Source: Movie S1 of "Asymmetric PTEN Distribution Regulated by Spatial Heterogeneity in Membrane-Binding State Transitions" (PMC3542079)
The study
The authors track single molecules of PTEN, a PtdIns(3,4,5)P3 phosphatase that shuttles between cytoplasm and plasma membrane, in living Dictyostelium discoideum cells. They analyse lateral diffusion together with membrane-binding time, in polarized and non-polarized cells.

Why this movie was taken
It is the example recording from a polarized, migrating cell. The cell (parental strain wild-type Ax2) expresses PTEN-G129E, a mutant without substrate binding or phosphatase activity, fused to HaloTag and labelled with the dye tetramethylrhodamine (TMR). Objective-type TIRF microscopy shows the basal membrane; bright spots are single labelled molecules bound there. A spot can vanish by leaving the membrane or by photobleaching. Single greyscale panel; the cell is chemotaxing rightward, toward a cAMP source. The printed clock runs from 0 to 11 s over 360 frames; the paper's analysis uses 33 ms intervals, which fits this. Scale bar 5 µm.

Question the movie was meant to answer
Where on the basal membrane of a migrating cell do single PTEN molecules appear, how long do they stay, and how do they move?

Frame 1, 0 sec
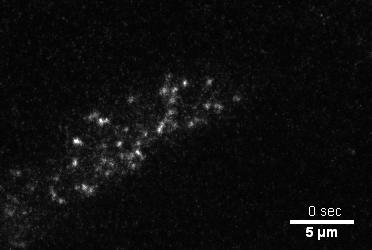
A Dictyostelium cell climbing a cAMP gradient keeps PtdIns(3,4,5)P3 at its leading edge, where it promotes actin-driven protrusion. PTEN helps confine the lipid by dephosphorylating it to PtdIns(4,5)P2, and in other work PTEN accumulates at the sides and rear. PTEN can act only while on the membrane, so its supply depends on where molecules bind from the cytoplasm, how long they stay and how far they diffuse before release. The G129E mutant reports this shuttling without catalysis or substrate-pocket binding; its attachment probably relies on other contacts, such as the N-terminal PtdIns(4,5)P2-binding motif. Because TMR also bleaches, a lost spot is not necessarily a dissociation.

At time zero, several dozen PTEN molecules are already bound along an elongated footprint, roughly 15 µm long and pointing up the gradient. They are densest through the middle and rear and along one flank, and only a few lie toward the front, which agrees with a front-poor distribution. However, the unlabelled front edge may extend beyond the last spots, or be lifted off the glass. Sharp spots probably are single, slow molecules; elongated or merged ones may be moving or overlapping neighbours. Fainter spots behind the tail may belong to a second cell. One frame cannot yet show residence or motion.

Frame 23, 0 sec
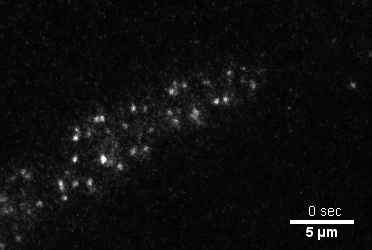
PTEN is exchanging at the membrane within a fraction of a second, while some molecules stay much longer. Two spots along one rear flank, and one on the same flank farther forward, keep nearly the same positions through most or all of this roughly 0.7 s. These are probably single bound molecules diffusing slowly, although the rearmost ones vary in brightness, so replacement at the same place is possible. Elsewhere the pattern turns over: a chain of spots across mid-cell breaks up, and a bright spot appears toward the rear and remains, consistent with binding from the cytoplasm or several molecules overlapping. Diffuse signal between spots may come from faster molecules blurred within an exposure.

Clear spots now also lie almost 2 µm nearer the cAMP source. *Dictyostelium* usually crawls far too slowly to cover that, so PTEN has probably reached front membrane that was already there, or membrane newly settled onto the glass. The front is therefore accessible to PTEN, and the earlier front-poor pattern was partly a momentary sample.

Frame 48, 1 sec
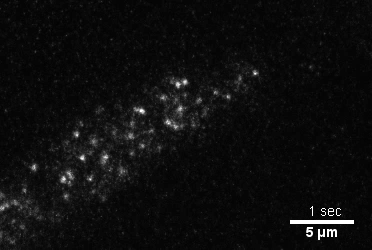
PTEN keeps exchanging across the basal membrane, with long-lived and short-lived molecules side by side. The rear-flank spots noted earlier persist: one holds its position, while the other creeps forward about half a micrometre in roughly 0.8 s. Farther forward on the same flank, a pair also stays, one member shifting slowly toward the other. A new spot appears behind that pair early in the interval and remains to the end, so that molecule probably stays bound for at least 0.6 s.

The bright rear spot dims and breaks into several nearby spots, favouring overlapping molecules that separated, left or bleached. Two spots on the opposite flank are lost, leaving diffuse signal.

A spot at the foremost part of the footprint appears midway and lasts about 0.4 s, so front membrane can retain PTEN as well as receive it. Front spots remain sparse and the faint front edge hardly advances. Yet nearly all the molecules that can be followed throughout shift forward, by about 0.3 µm on average. Random diffusion would not give them a shared direction, so the crawling cell is probably carrying its bound PTEN up the gradient.

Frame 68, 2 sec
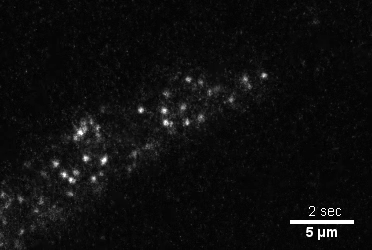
PTEN is turning over unevenly: a few molecules stay put while the membrane around them exchanges its PTEN. Two rear spots and one on the flank farther forward persist through this roughly 0.7 s, shifting by less than about 0.3 µm, as expected for slow, stably bound molecules. The flank spot's close partner merges with it and is lost as a separate spot, so it may have overlapped, dissociated or bleached.

Several mid-cell molecules disappear, leaving a sparse gap with only blurred signal along the opposite flank, probably from faster molecules. Meanwhile a single rear-flank spot becomes a cluster with a diffuse halo. Local binding or converging molecules could produce this, but so could membrane settling closer to the glass.

At the front, the earlier foremost spot vanishes quickly, while another just behind it persists for about 0.4 s. A new molecule then binds about 0.7 µm farther ahead, further evidence that front membrane receives and briefly holds PTEN.

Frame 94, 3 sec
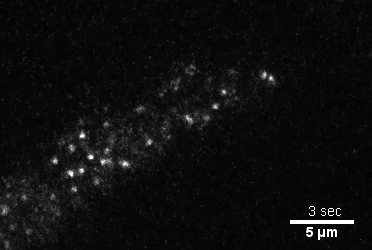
One PTEN molecule now stays on the front membrane as long as many do farther back, so the front does not simply reject PTEN. The foremost spot keeps its position for this whole interval of roughly 0.9 s, which corrects my earlier "briefly holds". A second spot appears about 0.6 µm away midway and remains. Two stays cannot show that the front retains PTEN as well as the rear does. In other work, membrane rich in PtdIns(3,4,5)P3 both reduces PTEN binding and speeds its release, for G129E too (PMC6203803).

In mid-cell, two PTEN spots about 0.8 µm apart drift together over roughly 0.4 s and become one brighter spot. Slow lateral diffusion could bring them below the resolution limit without any binding between them, though loss or replacement of one is possible.

Toward the rear, the cluster with the halo resolves into separate spots that rearrange and thin out, arguing for overlapping molecules. New spots persist along the opposite flank, while blurred signal fills the earlier mid-cell gap, probably from fast or short-lived PTEN. The flank spot seen earlier finally fades, by dissociation or bleaching.

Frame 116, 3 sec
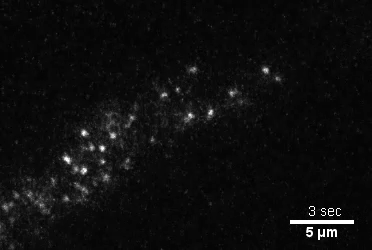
PTEN molecules remain bound long enough to wander across the membrane, and they do so at very different speeds within one cell. In the rear half, the two spots followed along one flank since the first frames are both still present, nearly 4 s on if never replaced. One stays within about 0.2 µm through this roughly 0.7 s. The other drifts about 0.7 µm toward that same flank, then dims as a second molecule appears beside it. This probably reflects slow lateral diffusion, since one path cannot distinguish a random walk from directed transport.

As a group, though, the bound molecules do share a direction: every one followed through the interval ends nearer the cAMP source, by about 0.4 µm on average. That fits the whole cell crawling forward, with diffusion scattering molecules around the shared movement.

Both front molecules also persist, their separation growing from about 0.6 to 1.1 µm, so they are not a stable complex. If unreplaced, the older has now stayed well over 1 s, which strengthens the view that front membrane can retain PTEN.

Turnover continues elsewhere. Three spots along the same flank, in mid-cell, appear and are reduced to one within about 0.1 s, leaving a smear that suggests faster or short-lived binding. One mid-cell molecule fades nearly in place, by dissociation or bleaching.

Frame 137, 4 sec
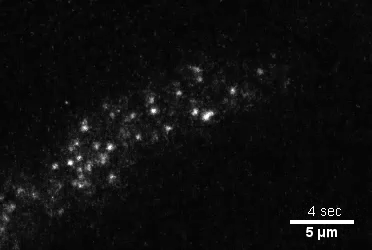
PTEN occupancy is shifting toward mid-cell through local binding while stably held molecules persist elsewhere. In the sparse middle, an elongated spot appears early and resolves into two that separate from about 0.5 to 0.9 µm. Two more molecules bind along the opposite flank and stay at least 0.3 s. So the earlier gap was a fluctuation in binding, not membrane that excludes PTEN.

At the front, the foremost molecule dims into a smear and is lost, by dissociation, bleaching or faster diffusion. Its neighbour stays throughout, drifting about 0.5 µm rearward. Three rear molecules also persist but shift in different directions, so the movements look like independent slow diffusion rather than the whole cell sliding. A step of 0.5 µm in roughly 0.7 s suggests diffusion near 0.1 µm²/s, though one track is only a rough guide.

A long-held flank spot behind the front brightens late and elongates, probably because another molecule joins or overlaps it.

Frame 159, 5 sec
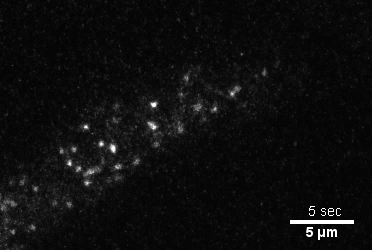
PTEN molecules bound at the same time are mixing a wide range of mobilities, from nearly stationary to clearly wandering. Over roughly 0.7 s, the rear-flank spot followed since the first frames stays within about 0.2 µm, and one in mid-cell drifts about 0.5 µm toward that flank. A third, blurred at first, travels about 0.9 µm, starting on the opposite flank and moving forward and inward. A single random walk gives uneven steps too, but this spread probably also reflects different modes of membrane attachment. In other work, PTEN shows three mobility states, with diffusion coefficients from about 0.01 to 0.75 µm²/s (PMC6203803).

The foremost spot lasts the whole interval with little movement. If it is the neighbour that survived earlier, this front molecule has been bound for about 3 s, again supporting retention there.

The bright, elongated flank spot behind the front weakens and separates into two dimmer, blurred signals, consistent with overlapping molecules. In the rear, several clustered molecules disappear and leave a sparse centre, while a nearly stationary neighbour brightens late, probably by another molecule joining or overlapping it.

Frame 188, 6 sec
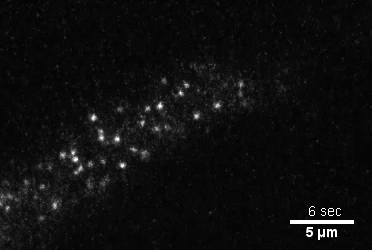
Several PTEN molecules stay bound for roughly 0.9 s, and most of them shift toward the front together, as molecules carried by a crawling cell would. The rear pair persists side by side while drifting about 0.5 and 0.7 µm forward and toward one flank. A spot on that flank moves almost 1 µm forward, and one farther ahead about 0.5 µm. The average shift of about 0.3 µm is probably the cell's own advance. A spot nearer the front ends slightly the other way, so independent diffusion adds to it.

A bright mid-cell molecule blurs and is lost within about 0.3 s, while another binds beside the forward flank spot and remains, dimmer. On the other flank, a blurred signal lasts throughout, so blur need not mean short-lived binding, as I suggested, though several molecules could contribute.

At the front, the foremost molecule, held for about 3 s, is lost at the start, by dissociation, bleaching or membrane lifting. The bright spot behind it dims but stays while moving about 0.7 µm forward. Fainter signals beyond it are brief and the faint front edge stalls, so the tip holds little PTEN.

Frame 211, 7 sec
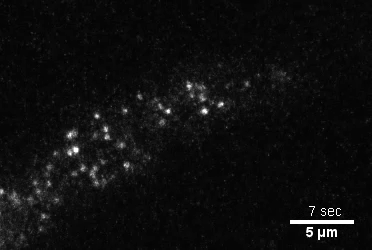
PTEN now reaches nearly to the cell's front tip, and the signal there looks different from the stable spots behind it. The earlier foremost spot persists through this roughly 0.7 s, creeping about 0.5 µm forward. Another molecule binds nearly 2 µm away, near the tip, and lasts about 0.3 s. Beyond them, a diffuse patch sharpens midway and stays, so signal beyond the front spots is not always brief, as I had suggested. Fast or rapidly exchanging PTEN could produce this blur, as could membrane settling onto the glass.

Farther back, stable molecules take different paths: one on a flank stays within 0.3 µm, a mid-cell molecule drifts about 0.6 µm toward the opposite flank, and a rear one moves about 0.7 µm forward. Their average, however, is forward by about 0.4 µm, and nearly nine in ten end nearer the cAMP source. The cell therefore probably carries them along while each also diffuses independently. One member of a mid-cell pair is lost while the other stays, and a new neighbour appears beside it late. Mid-cell spots along the opposite flank come and go, leaving it sparse, while a new cluster forms on the rear flank.

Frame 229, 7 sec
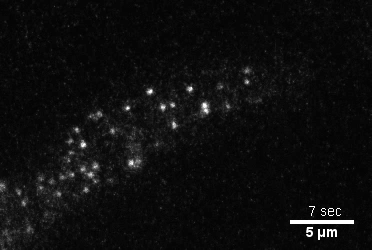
PTEN occupancy near the front stays low but persistent, while molecules farther back pass close to one another without staying joined. One front molecule keeps its place within about 0.2 µm through this roughly 0.6 s, and a second appears about 0.9 µm away near the end. The diffuse patch beyond them fades early, so my statement that it stays was premature. Faint signal nevertheless spreads roughly 0.7 µm farther toward the cAMP source, so the front edge is probably advancing again while almost no PTEN is held there.

In mid-cell, two neighbours converge into one brighter spot, then separate to about 0.75 µm. Two molecules passing through the same unresolved area would explain this without dimerization, though either could have been replaced. Beside them, a blurred spot gives way within about 0.1 s to a sharp one about 0.9 µm away, probably a new arrival or a brief fast step. In other work, PTEN also leaves the membrane and rebinds up to about 2 µm away (PMC4161299).

A rear-flank molecule persists throughout, shifting about 0.4 µm; late on, a blurred neighbour and halo appear beside it, suggesting local binding or mobile PTEN arriving.

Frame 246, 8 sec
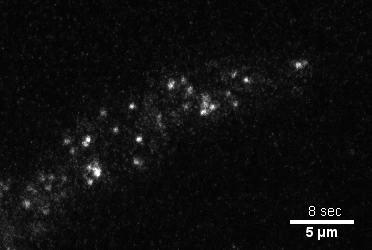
PTEN binds repeatedly at the cell's front tip while mid-cell membrane briefly loses most of its stable molecules. At the tip, about 4 µm ahead of the long-held front spot, a signal appears, fades and is briefly lost, then returns at nearly the same place and ends bright and two-lobed. New arrivals would explain this, but so would membrane moving in and out of the thin TIRF field or dye blinking. The front spot stays within 0.2 µm throughout.

In mid-cell, several spots disappear within about 0.2 s, leaving blurred signal that probably reflects faster PTEN, while molecules collect nearer the front. A sharp spot appears early within the former halo and stays for about 0.5 s; binding or slowing of a mobile molecule could produce it.

Four spots toward the rear and one on its flank persist and shift 0.3–0.4 µm forward, so cell advance may contribute alongside diffusion. Farther back, a cluster tightens and brightens, probably by overlap.

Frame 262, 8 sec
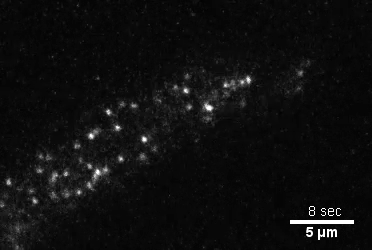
PTEN at the cell's rear is becoming more stably held while occupancy at the front tip collapses. Over roughly 0.5 s, blurred tail signal gives way to many sharp spots along both flanks, without a clear rise in the number of spots. Slowing of mobile molecules or their replacement by slower ones would explain this, though membrane settling into the TIRF field could also sharpen them. These spots run on from the rear of the footprint, making my second-cell suggestion less likely for this region. The bright rear-flank cluster first tightens, then opens into a chain, again favouring overlap over a stable assembly.

At the tip, the two-lobed signal fades within about 0.2 s, and only weak, scattered signals return. The long-held front spot barely moves, and neighbours form a short row beside it late.

Persistent molecules from rear to front again shift forward, by about 0.25 µm on average. That is roughly 0.5 µm/s, brisk for *Dictyostelium* of this strain (about 14 µm/min chemotaxing in other work, PMC7377449). Crawling of the whole cell, with diffusion spreading individual paths, would account for it.

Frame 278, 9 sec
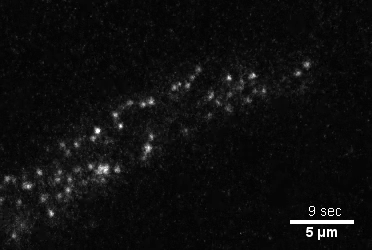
Bound PTEN is carried forward as the cell surges up the gradient: over roughly 0.5 s, nearly every molecule that can be followed ends closer to the cAMP source, by about 0.4 µm on average. On the mid-flank opposite the rear-flank cluster, spots persist and share this shift, and late on new ones join them in single file. Tracking along the cell's edge would give this line, but so could local binding or membrane contact there. The membrane beside the line holds few molecules. In this sparse interior, one sharp spot appears and is gone within about 0.2 s, probably a brief binding event.

Near the front, a two-lobed spot loses its blurred partner, and the remaining molecule drifts about 1 µm toward that flank. The row beside the long-held front spot scatters.

At the tip, signal stays weak, then two clear spots appear within about 0.1 s, so the collapse I described was temporary.

The rear-flank chain condenses into a bright cluster again, and the site moves forward about as far as the single molecules do. Recurrence at one place in the moving cell suggests locally favoured binding, beyond the chance overlap I favoured; a contact point fixed on the glass would be left behind.

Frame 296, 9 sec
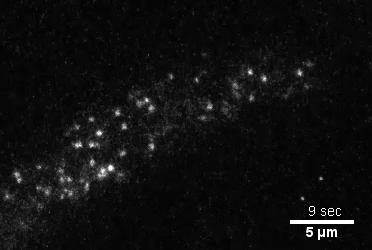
PTEN is being held at the front tip as well as farther back, so membrane there can retain molecules and not merely receive them. The rearward of the two tip spots stays within about 0.2 µm for roughly 0.6 s while the foremost weakens and flickers. This corrects my emphasis on brief tip binding. Just behind, two molecules keep their places about 1.2 µm apart for most of the interval.

Toward the rear, a bright flank spot, another beside it and one in the interior also persist, shifting by about 0.3 µm or less. Between the rear flanks, several sharp spots appear late, probably by binding or slowing. The rear-flank cluster brightens, then separates into neighbouring spots; overlap still explains it, perhaps at a favoured site.

The single-file flank line breaks up, so it was a momentary arrangement, not a lasting structure. At the tail, sharp spots give way to blurred signal, probably through dissociation, bleaching or faster motion, though membrane lifting is possible.

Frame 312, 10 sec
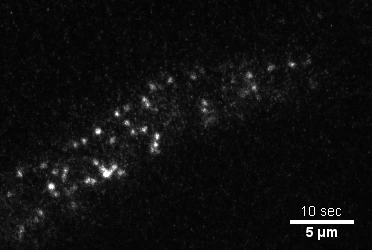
PTEN lines up along the flank opposite the rear cluster while molecules elsewhere keep exchanging. By the end of this roughly 0.5 s, that flank carries spots in loose single file almost to the tip. The line I called momentary has therefore re-formed, suggesting that this edge repeatedly favours binding or closer glass contact. The line does not come at the interior's expense: spots near the edges make up no larger a share than before, so this is not clear evidence for the side enrichment known for PTEN. The rear-flank cluster stays bright, changing from a chain to a V shape, as molecules rearranging at a favoured site would.

Farther forward on the cluster's flank, one bright spot blurs midway and gives way to a short row of three that remains. Local binding or slowing of mobile PTEN could produce this.

Tip spots weaken to diffuse signal within about 0.2 s, then sharp ones appear, so retention there is limited and replacement likely. A long-held molecule behind them shifts only about 0.3 µm. Toward the tail, crowded spots thin out, leaving one that brightened and stayed.

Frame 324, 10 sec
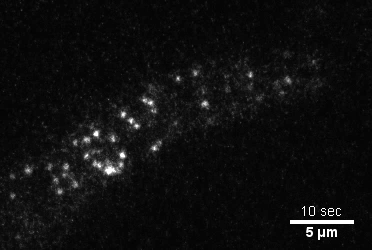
PTEN keeps concentrating at the rear-flank site while individual molecules there rearrange. Over roughly 0.4 s the V-shaped cluster tightens into one very bright spot, then opens into an arc with sharp spots on both arms around a sparse interior. Several molecules overlapping and separating would explain this. Since it first brightened the site has travelled forward by about 1 µm, keeping its place in the crawling cell. That favours local binding to something the cell carries with it over closer contact at a fixed point on the glass, though diffraction hides how many molecules are present.

Opposite the cluster, several flank molecules stay in order and move about 0.5 µm or less, so the rear part of that line holds together through slow diffusion. Farther forward the line breaks up: the spots nearest the tip are lost within about 0.2 s, and another appears slightly behind and stays, blurred. A long-held front molecule shifts only about 0.1 µm. The row of three that I said remains is reduced to a close pair. Toward the tail, the bright spot fades among neighbours and sharp signals blur, by dissociation, bleaching, faster motion or membrane lifting.

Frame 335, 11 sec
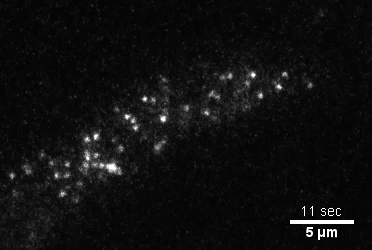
PTEN is repopulating the front half of the cell while slow molecules hold their places farther back. Over roughly 0.4 s, sharp tip spots give way to a diffuse patch, then sharp spots return there, while several more appear behind them within about 0.1 s. New binding or slowing of mobile PTEN could do this, as could membrane settling onto the glass. One molecule just behind the tip appears early and stays about 0.25 s almost in place, and the long-held front molecule again shifts only about 0.2 µm.

The flank opposite the rear cluster keeps its three spots in order, moving about 0.3 µm. Two of them trace back without a break to the rear-flank pair of the first frames. If never replaced, these molecules have stayed bound for about 11 s and kept their place in the cell while it crawled some 5 µm. Just ahead, a molecule probably drifts about 0.9 µm into the interior and brightens, although replacement is possible; if so, PTEN bound at the side can leave it by lateral diffusion.

At the rear-flank site the arc loses its forward arm and flattens into a row, with its brightest spot still in place, again suggesting a favoured site with changing occupants.

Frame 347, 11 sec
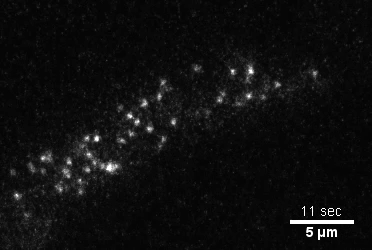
PTEN molecules bound side by side are separating, as independent diffusion on the membrane would predict. In the trio opposite the rear cluster, two stay within about 0.3 µm over roughly 0.4 s. The third fades briefly, then lies about 0.6 µm away, toward the interior and rear, so the ordered row I described was not a stable assembly. Nearby, the bright interior molecule holds for about 0.2 s, dims, then lies about 0.8 µm toward the rear-cluster flank. That late jump could be a fast step or a replacement.

Farther forward on the opposite flank, one molecule drifts about 0.5 µm ahead and another sharpens and stays, so single file returns along this edge.

Near the front, a diffuse patch gives way to one sharp spot that remains, consistent with slowing or new binding. A new foremost molecule keeps its place for about 0.25 s, and one behind it persists throughout, again showing retention there. The rear-flank site stays bright while its neighbours rearrange.

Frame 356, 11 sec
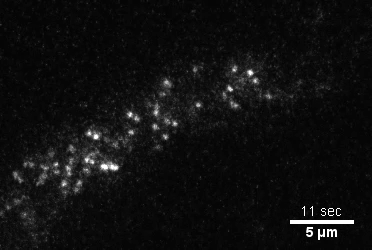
PTEN is withdrawing from the front tip while much of the front, middle and rear keeps its bound molecules. Over roughly 0.3 s, the foremost spot is lost within about 0.1 s, leaving only diffuse signal beyond a weak spot about 4 µm farther back. Retention at the tip therefore ended soon after I noted it, by dissociation, bleaching or membrane lifting. Behind it, the long-held front molecule again shifts only about 0.2 µm and gains a neighbour late. Another molecule drifts about 0.7 µm forward in small steps, as diffusion would produce.

In mid-cell, two of the former trio hold their places, while the third dims, then lies about 0.4 µm away. New spots bind nearby and in the gap behind the front. The rear-flank site stretches into a bar and ends as two bright spots about 0.8 µm apart.

After 11 s, several dozen molecules remain visible, so fresh binding from the cytoplasm probably keeps replacing those that dissociate or bleach.

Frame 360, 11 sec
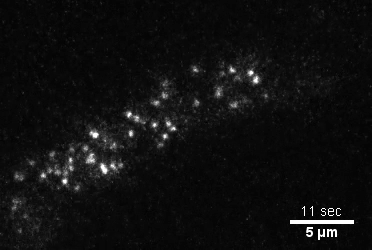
PTEN molecules are mostly holding their places over this roughly 0.13 s, while a few move or exchange much faster, so slow and mobile populations coexist to the end. Two neighbours near the front, a pair on the mid-flank and several mid-cell spots shift by about 0.2 µm or less, in line with the slow diffusion estimated earlier. By contrast, two spots just behind the front converge into one blurred spot up to 0.9 µm away, and an elongated mid-flank signal becomes one rounder spot. Fast steps could explain these, as could loss and replacement.

At the rear-flank site, the forward bright spot splits into two dimmer ones while its partner elongates, so each probably contained several molecules. Beside the opposite rear flank, two spots sharpen in the interior and then fade within about 0.1 s, probably brief binding or brief slowing. The tip keeps only diffuse signal and the weak spot behind it dims, leaving the front sparsely occupied, although PTEN visited and sometimes stayed there earlier.

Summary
PTEN shuttles between cytoplasm and plasma membrane, where in other work its phosphatase activity helps restrict PtdIns(3,4,5)P3 to the leading edge. G129E reports the shuttling without catalysis. Throughout the 11 s, PTEN molecules bound, shifted and were lost unevenly. About 50 were visible at 0 s and again at 11 s, so despite bleaching, fresh binding probably replaced losses.

The cell crawled forward throughout and carried bound PTEN with it. The faint front edge advanced about 5 µm, and molecules from rear to front shifted the same way at about 0.4 µm/s (24 µm/min), slowest in the last second. In the companion non-polarized cell the shared drift is only about 0.1 µm/s.

Most molecules lay in the middle and rear. At 3 s a pair held the front about 3 µm beyond the first frame's foremost spot, and by 10 s PTEN dotted the membrane about 6 µm beyond it. Faint signal already reached over 2 µm past that spot at the start, so crawling plus filling of existing front membrane explains this. By 11 s the tip held only diffuse signal. From about 8 s molecules gathered at a rear-flank site, brightest between 10 and 11 s. Signal reaches the field's edge, so the true rear is not defined, and a second cell there is not excluded.

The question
Largely answered for this one cell. Where: PTEN appears along the whole footprint, but the front 6 µm holds roughly half as many spots per area as the middle and rear. How long: most visible stays are 0.1–0.3 s, with a long tail. Spots appearing in the front 6 µm last about 0.2 s on average against 0.3 s elsewhere, and reach half a second in 6% of cases against 17%. So the front both holds fewer molecules and usually keeps them more briefly, though one front molecule stayed about 3 s (2–5 s). Two mid-to-rear molecules can be followed for the whole movie, if never replaced. How they move: after allowing for the cell's advance, spots followed for half a second or more diffuse at about 0.06 µm²/s (mostly 0.02–0.15), close to the slow states reported for PTEN (PMC6203803). Blurred signal and sudden jumps suggest faster molecules, but these are missed by tracking. The movie cannot separate dissociation from bleaching or confirm identities in crowded regions; bleaching controls and many more cells are needed.

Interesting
1. PTEN repeatedly condensed and spread at one rear-flank site (about 8–11 s). The site stayed about 19 µm behind the front edge and moved forward over 1 µm with the cell, so a contact point fixed on the glass is unlikely. A lipid or protein patch carried by the cell, or a fold of membrane held close to the glass, could explain it. Confidence is moderate for recurrence, low for cause; the 7 s halo lay about 3 µm farther forward in the cell, so is probably separate. Test: image PTEN with an inert membrane marker and a PtdIns(4,5)P2 reporter.

2. Sharp and diffuse PTEN signals alternated at the tip (8–11 s). Molecules may switch between slow and fast attachment, leave and rebind nearby, as seen for PTEN in other work (PMC4161299), or the membrane may lift. Confidence is low. Test: faster imaging with two-state tracking, alongside interference reflection microscopy.

3. Two molecules bound near the rear flank at 0 s were still there at 11 s, about 16 µm behind the front edge throughout, although the cell had moved about 5 µm. Stably bound PTEN may keep its place in the polarized cell, so long-lived binding would help keep PTEN away from the front. Confidence is moderate; unnoticed replacement is the main alternative. Test: sparser labelling, so that single long tracks cannot be exchanged, and compare mutants of the N-terminal lipid-binding motif.

